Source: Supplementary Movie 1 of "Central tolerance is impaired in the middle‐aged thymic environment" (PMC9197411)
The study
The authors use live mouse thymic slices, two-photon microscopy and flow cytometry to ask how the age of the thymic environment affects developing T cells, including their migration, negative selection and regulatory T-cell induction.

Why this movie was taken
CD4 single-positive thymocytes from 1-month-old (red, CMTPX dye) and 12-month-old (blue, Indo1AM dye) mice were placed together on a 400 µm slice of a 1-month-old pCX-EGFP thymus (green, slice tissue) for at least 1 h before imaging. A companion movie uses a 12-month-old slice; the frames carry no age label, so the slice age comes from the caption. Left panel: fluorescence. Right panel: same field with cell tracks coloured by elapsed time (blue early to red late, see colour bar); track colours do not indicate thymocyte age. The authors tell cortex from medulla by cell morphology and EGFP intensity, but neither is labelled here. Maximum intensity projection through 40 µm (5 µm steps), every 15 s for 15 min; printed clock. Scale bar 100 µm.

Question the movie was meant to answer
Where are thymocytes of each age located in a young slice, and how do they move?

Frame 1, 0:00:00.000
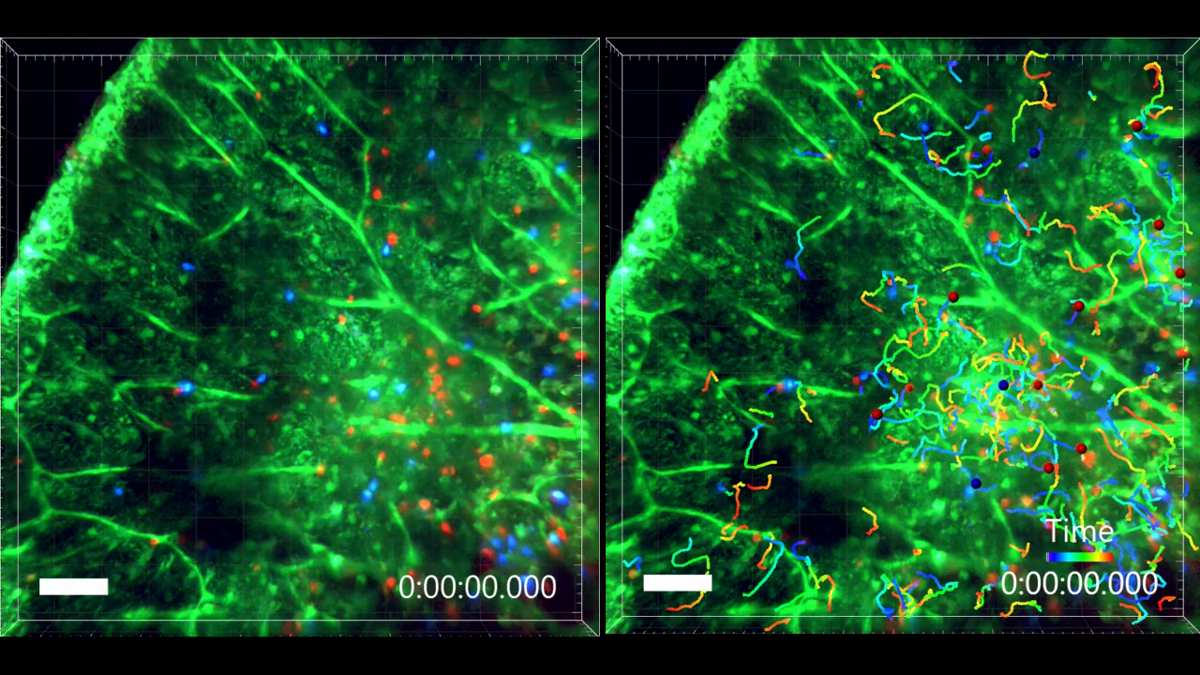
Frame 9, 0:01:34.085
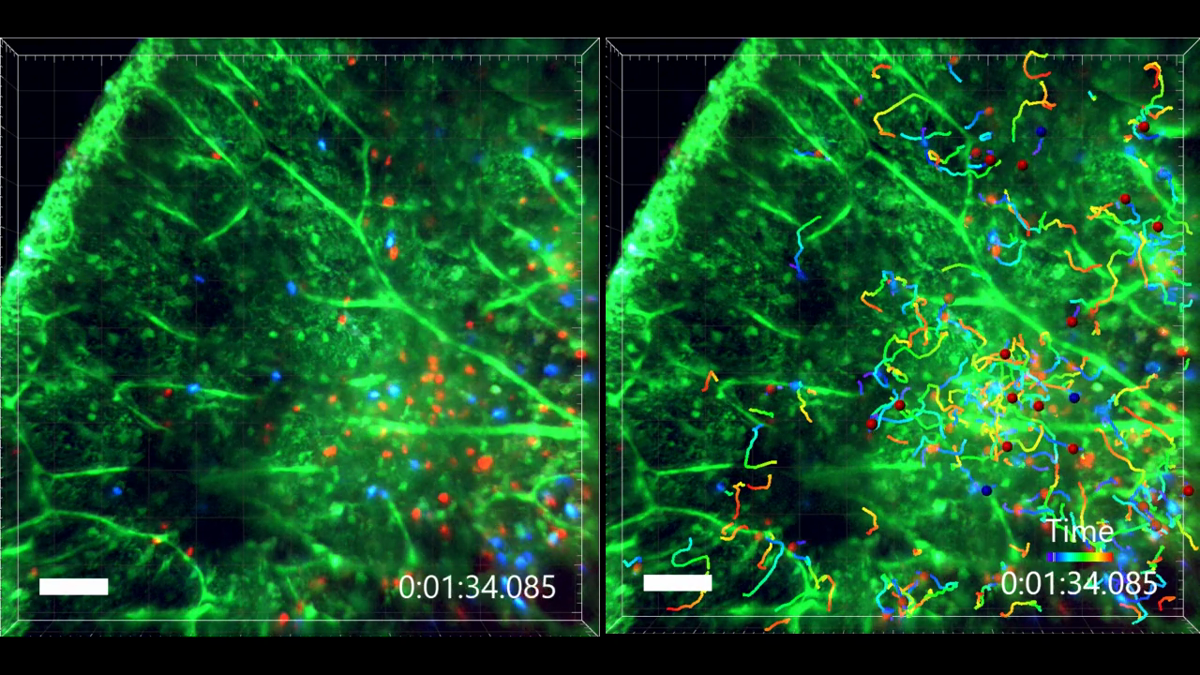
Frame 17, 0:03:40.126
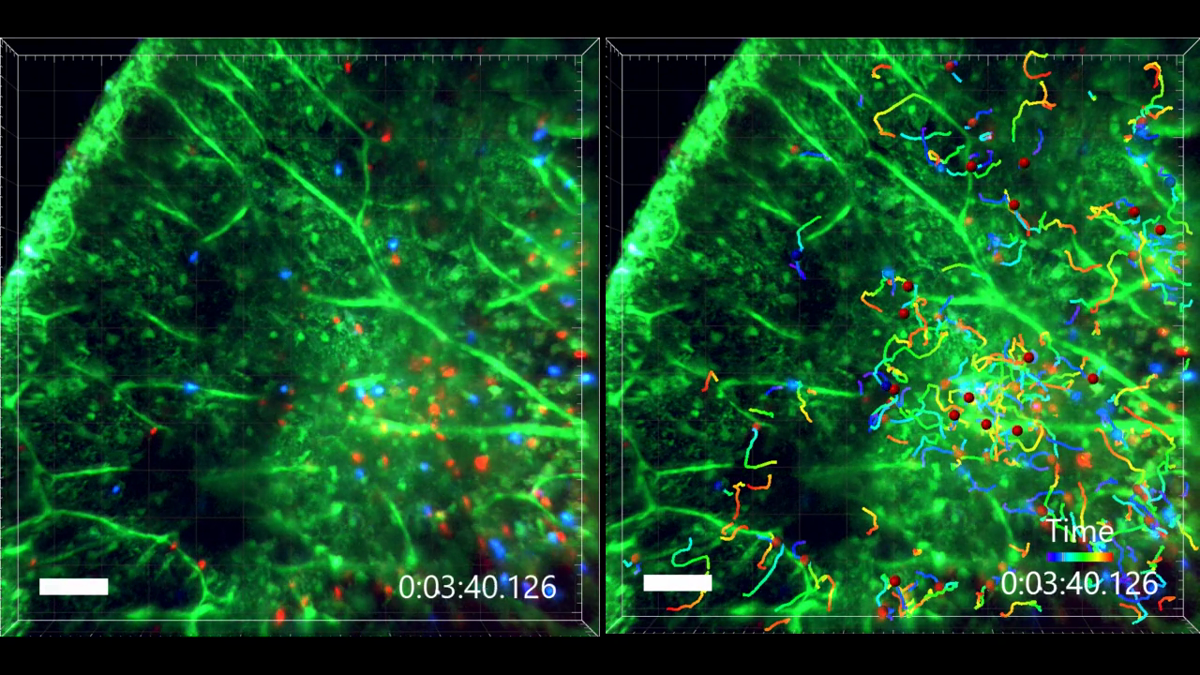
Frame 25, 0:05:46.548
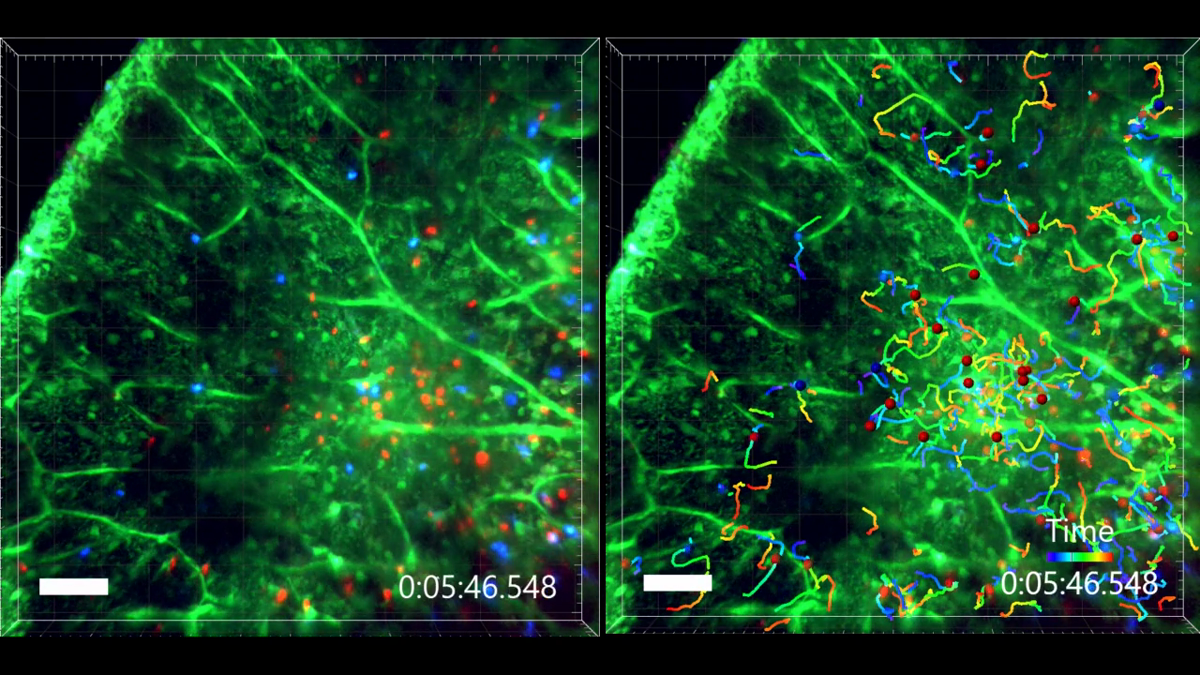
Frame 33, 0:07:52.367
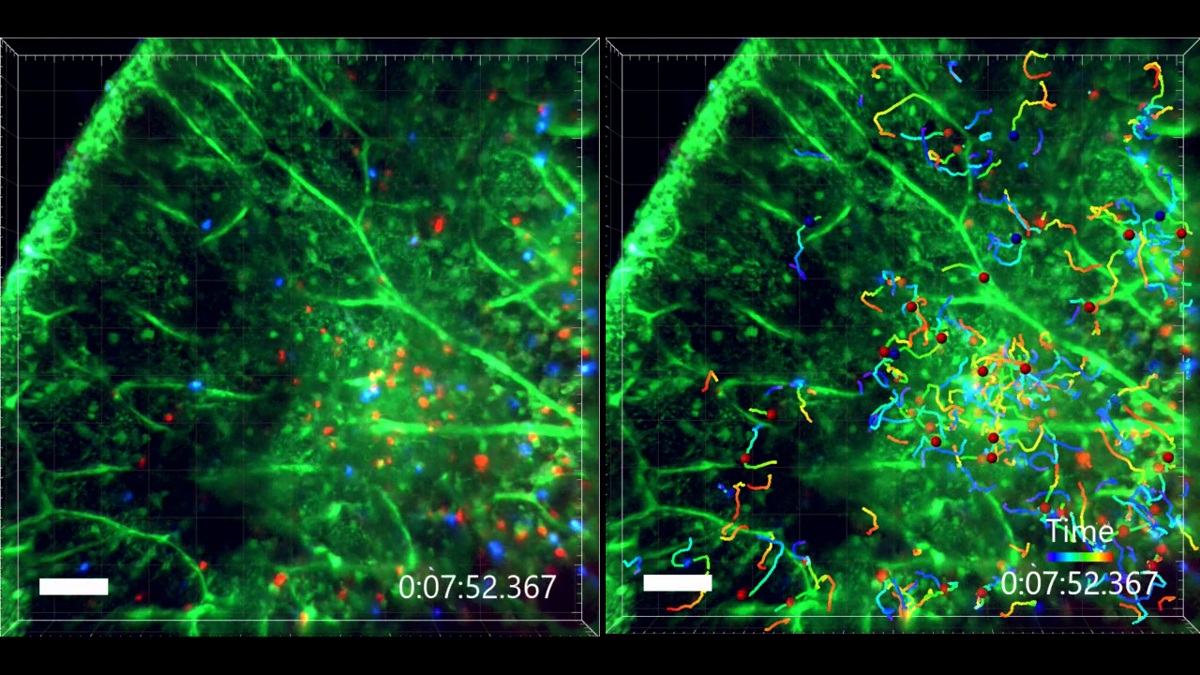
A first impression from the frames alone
A fixed, oversized CMTPX cell elongates and begins to creep after about 13 minutes. Frames and notes: this cell, about 20 µm across and far larger than other CMTPX cells, stays round and nearly fixed while its neighbours rearrange. From about 13:24 it elongates, and it has crept about 10 µm by 14:59. Inference: it could be a blast ending an antigen-induced arrest, a phagocyte loaded with young thymocytes or their dye, or a conjugate. The late shape change makes an inert clump less likely. A phagocyte would be notable, because clearance of dying thymocytes accompanies negative selection.

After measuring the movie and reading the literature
Large, slow dye-labelled cell stretches and creeps
One unusually large red-dyed object in a mouse thymus slice wanders slowly, then stretches and moves about 10 µm in the last two minutes; no green host signal travels with it, which favours a large donor cell or stuck-together donor cells over a host scavenger cell, but its identity was never tested.

The decisive tests cannot be run: there are no z-planes and no nuclear, viability, calcium or phagocyte marker. What follows concerns one object in Movie 1 and one similar object in Movie 2.

Donor CD4 thymocytes crawl quickly through young thymus, about 14 µm/min in the source paper. The CMTPX object below the thick EGFP strand is different. It is the only site in the analysed field with repeated detections above 100 px, its half-maximum area is nearly four times the typical red cell's, and it wanders over a few micrometres. Its red core is clipped, and a blurred bright spot fits almost as well as an 18-21 µm disc, so 20 µm is an upper bound.

The late event is real but small. In 6 of 6 frames from 55 to 60 it is more stretched than in frames 15-54 at the two lower thresholds, with some overlap at the higher ones. It moves 10 µm in about 110 s, the largest of 51 windows, while the tissue moves under 1 px. Red appears at the front and leaves the rear.

The first reader's contrast does not hold. The object was pear-shaped in the first three minutes with red bodies touching it, and it had already shifted 7 µm about frames 18-25.

Identity is inferred. Host tissue carries EGFP, yet no green excess travels with the object, while a neighbouring EGFP body stands out by 83 grey levels. In Movie 2 green over the large cell vanishes once it leaves a strand. That speaks against a green host phagocyte, though weak EGFP could hide. No other red peak comes within 36 µm late in the movie; an arrival along the optical axis is not excluded. A large donor cell, or an aggregate, is the best reading at about 65%. The enrichment did not target B cells, CD11c cells or double-negative cells specifically, so contaminants are possible.

Recovery from antigen arrest is unsupported. The same laboratory found that low speed cannot identify a responding cell, and used calcium instead. About a quarter of windows from other cells here are as slow.

The Movie 2 cell lingers and then shifts about 23 µm, in cortex of an aged slice. It was elongated before it moved, so slow large cells recur (1 of 1 movie) but the shape sequence does not.

The text passages, Fig 1 and Supplementary Fig 1 do not report the cell. Arrest, aggregates and engulfment in slices are already described with proper reporters. This is a low-interest anecdote.

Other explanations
1. EGFP+ host phagocyte loaded with cells or dye, about 10%. For: slices contain phagocytes that engulf thymocytes. Against: no green excess in Movie 1 or in the Movie 2 cell once off the strand. Random sites in the same area range from -33 to +62, so weak EGFP over bright background could be missed. No phagocyte marker.
2. Antigen-arrested thymocyte resuming migration, about 10%. For: arrest on antigen, and rare activated slow cells even in wild-type slices. Against: no added antigen, no calcium readout; the same laboratory states that speed overlap precluded low velocity as a sign of response in one cell; slow cells are common here.
3. Ordinary cells merely overlapping in the 40 µm projection, one moving at the end, about 12%. For: a red body lies 13-15 µm from the centre in frames 4, 6, 7 and 14, area varies about 1.5-fold or more, and a dim red fringe lies at the lower right late. Against: one smooth body; no separate red peak nearer than 36 µm in frames 48-60, with a search that did find the early neighbour in some frames, though not all. An axial arrival cannot be excluded.
4. Inert clump or tissue deformation, about 3%. Against: drift and front/rear measures.

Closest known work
Nearest: PMC6525199 (passages opened), same laboratory, dyes and slices. Activated thymocytes, single or in aggregates, slow down and stay near antigen-presenting cells, identified by calcium; rare activated slow cells occur in wild-type slices. What is left here: one large object filmed stretching at the end of a pause, without calcium, so no new principle.
PMC3660248 (passages opened): arrest within minutes of negative-selecting peptide, and death with engulfment by macrophages; differs in added peptide and death reporters.
PMC6957271 (passages opened): thymocytes die touching or inside LysM-GFP phagocytes; here no phagocyte marker and no EGFP excess.
PMC6277225: search abstract only, ERK activity and motility; a lead, not a test.

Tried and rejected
Drift or local deformation as cause (rejected). Saturation as sole cause of size: contributes, not fully excluded. Lateral arrival of a second cell late: my first neighbour test failed its control, missing the visible early satellite in frames 3-7; the permissive search found it in frames 3, 4, 6, 7, 8 but not 5, and still none within 36 µm in frames 48-60. EGFP+ host phagocyte disfavoured. 'Fixed and round until 13 min' rejected as stated. Duplicate frames: only 1-3 in each movie.

